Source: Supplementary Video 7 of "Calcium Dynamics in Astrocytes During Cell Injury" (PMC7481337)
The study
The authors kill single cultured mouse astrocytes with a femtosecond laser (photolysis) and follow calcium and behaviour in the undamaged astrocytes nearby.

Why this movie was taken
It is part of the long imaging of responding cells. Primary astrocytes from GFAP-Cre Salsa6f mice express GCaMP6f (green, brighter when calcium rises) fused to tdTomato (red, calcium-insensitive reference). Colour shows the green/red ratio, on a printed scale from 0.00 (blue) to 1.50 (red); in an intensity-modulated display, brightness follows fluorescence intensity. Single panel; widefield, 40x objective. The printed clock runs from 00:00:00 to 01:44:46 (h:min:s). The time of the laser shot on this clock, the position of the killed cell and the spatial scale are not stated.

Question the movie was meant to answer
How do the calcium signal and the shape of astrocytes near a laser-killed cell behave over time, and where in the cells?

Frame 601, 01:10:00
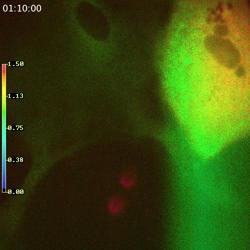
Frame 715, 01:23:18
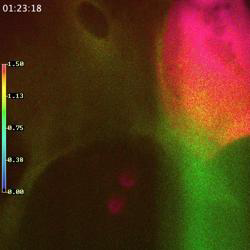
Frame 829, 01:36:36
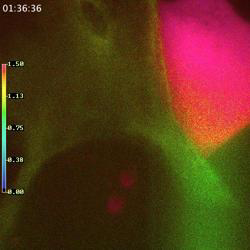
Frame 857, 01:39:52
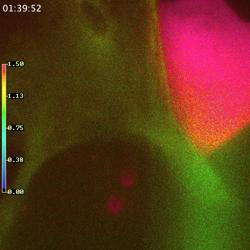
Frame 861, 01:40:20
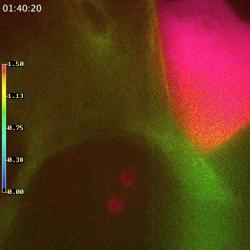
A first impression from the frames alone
Oscillations end by a rising floor, then one cell runs away about 50 min after the kill. Seen: troughs climb from about 0.77 to 0.95 while peaks stay near 1.05, swings vanish by about 01:13, and the large cell then climbs past 1.50 while the upper neighbour stops on a plateau near 1.2-1.3. The interspike ratio had already crept up before this. Inference: clearance weakens, or entry grows, until the oscillator is stuck in a high state, and the two cells differ in whether they can hold it. This would be delayed secondary failure of a responding cell. Phototoxicity, bleaching of tdTomato and greater reporter load in the bright cell are serious alternatives.

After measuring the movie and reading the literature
Astrocyte calcium pulses stop, then stay high
In one astrocyte beside a laser-killed neighbour, calcium pulses sped up about 40 minutes after the kill and within some minutes merged into a lasting high signal, after which the cell drew in its edges; with one cell and no equally lit unshot field, damage by the imaging light cannot be told apart from an effect of the neighbour's death.

This is one cell in one movie, and the test that would settle its cause, an equally lit field without a kill, is not among the files. What can be settled is whether the event is there and whether it is calcium.

After the lower astrocyte is killed near 26 min, the large cell at the right fires occasional whole-cell spikes and the upper neighbour fires more often. From about 65 min both quicken, and at 68-72 min they alternate between kept frames. The large cell's troughs then rise from about 0.76 to 0.95 within about 3 min while its peaks sag, and by 74 min neither cell oscillates. The large cell climbs on to about 1.37. The first reader's description holds, except that the peaks are not constant.

The slow creep before about 68 min is ordinary. A creep existed before the kill, at similar rate in several regions, though in the middle of the large cell this depends on the colour conversion. Videos 3 and 4 drift too, as does Supplementary Figure 2, and Methods mention red bleaching.

The later step is different. All 102 blocks of the cell rise at least twice as fast as before, and the rise starts in the upper right and reaches the lower tip about ten minutes later. At 74-76 min the cell's brightness over dead background is 5.8, near the 6.3 of its eight true spikes and far above the 3.1 between them. Bleaching alone would dim it. Afterwards the evidence weakens: brightness dips to 4.7 at 78-80 min while the ratio still climbs, so red loss or a change of thickness or focus probably adds to the final height. The cell then draws in its edges and its nucleus fades, which suits an ailing cell, but focus may contribute and reporter is retained, so death is not shown.

The contrast between a failing and a coping cell is weak. Both stop oscillating within about a minute, suggesting coupling or a shared stress such as light, and the upper cell's plateau is almost the colour of the empty floor.

The paper reports extra spiking in under 5% of cells and cites a two-cell movie that fits this file, but not the end of the spiking or the overload; Figures 2, 3, 7, 8 and 9 show other fields or shorter times. The nearest parallel is in cardiomyocytes, where some neighbours of a laser-killed cell keep high calcium and retract. I therefore call it a real event of known kind, seen in 1 of 2 responding cells and in none of four other movies, with cause undecided.

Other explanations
1. tdTomato bleaching or ratio drift. Explains much of the slow creep to about 68 min: similar slopes before the kill in the upper cell and top ROI on both tables; drift in Videos 3 and 4; G/R rising from about 1.5 to 2.8 over 200 min in Supplementary Figure 2; Methods admit red bleaching. Does not explain the abrupt, travelling, brightening step. Sole cause about 10%; contributor to final height about 75%.
2. Phototoxicity, alone or combined with injury: about 55%. For: both cells (2 of 2) stop oscillating within about a minute. No test excludes it.
3. Delayed failure caused by the neighbour's death: about 30%. For: the spiking follows the kill. Against: only 1 of 2 responding cells ran away, 0 of 4 other movies.
4. Display rescaling, splicing, saturation: about 3%. Scale switches at frames 167, 257-259 and 347, none in the window; no repeated kept frames. Clipping caps the top only.
5. Faster, aliased oscillation: about 5%. Low jitter in both cells argues against it.
6. Rounding or focus change as main cause: about 12%. The rise begins before the shape change, but the brightness dip at 78-82 min fits it as a contributor.
(Rivals 1-6 overlap; causes 2 and 3 are of the rise, the others are of the signal.)

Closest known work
Nearest opened: PMC7771078 (read by passages). After laser killing of one cardiomyocyte most neighbours recover, but in some calcium stays high and membranes retract, which the authors take as possible irreversible overload. Same: one killed cell, neighbour with lasting high calcium and retraction. Left as new: astrocyte, delay of about 45 min, and arrival through quickening pulses with a rising floor, in 1 cell.
PMC7481337 (source, opened): increased spike frequency, not its end or the overload.
PMC9364045 (opened, partly read): same group, Ast1; single-cell death reduces spontaneous activity and gives an ATP- and IP3-dependent transient from the ER; no late sustained rise in the part read.
Abstract only: PMC4648198 (lethal calcium oscillations in reperfused heart), PMC9313431 (delayed calcium deregulation in neurons), PMC11567556 (phototoxicity in live imaging).
Kanemaru et al. 2013, cited by the source for a 3 h calcium elevation in vivo, was not opened.

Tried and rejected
Taking the colour bar at face value: false steps at scale switches, so recalibrated. Rebuilding green and red from hue and brightness: fails its control. Right-hand background as brightness reference: separates true spikes poorly, but its unfavourable result is reported. Automatic left-edge tracking: too noisy; the shape change rests on viewing frames. Nuclear filling as proof of membrane failure: not separable from focus or rounding. The upper cell as one that 'holds' a plateau: its hue is nearly that of the dead-cell floor. Slow floor creep as failing clearance: similar drift precedes the kill in several ROIs. My earlier statement that late brightness simply matches spikes was too strong: it matches at 74-76 min, then dips. Searches found no astrocyte report of this sequence; they cover titles and abstracts of open papers only.

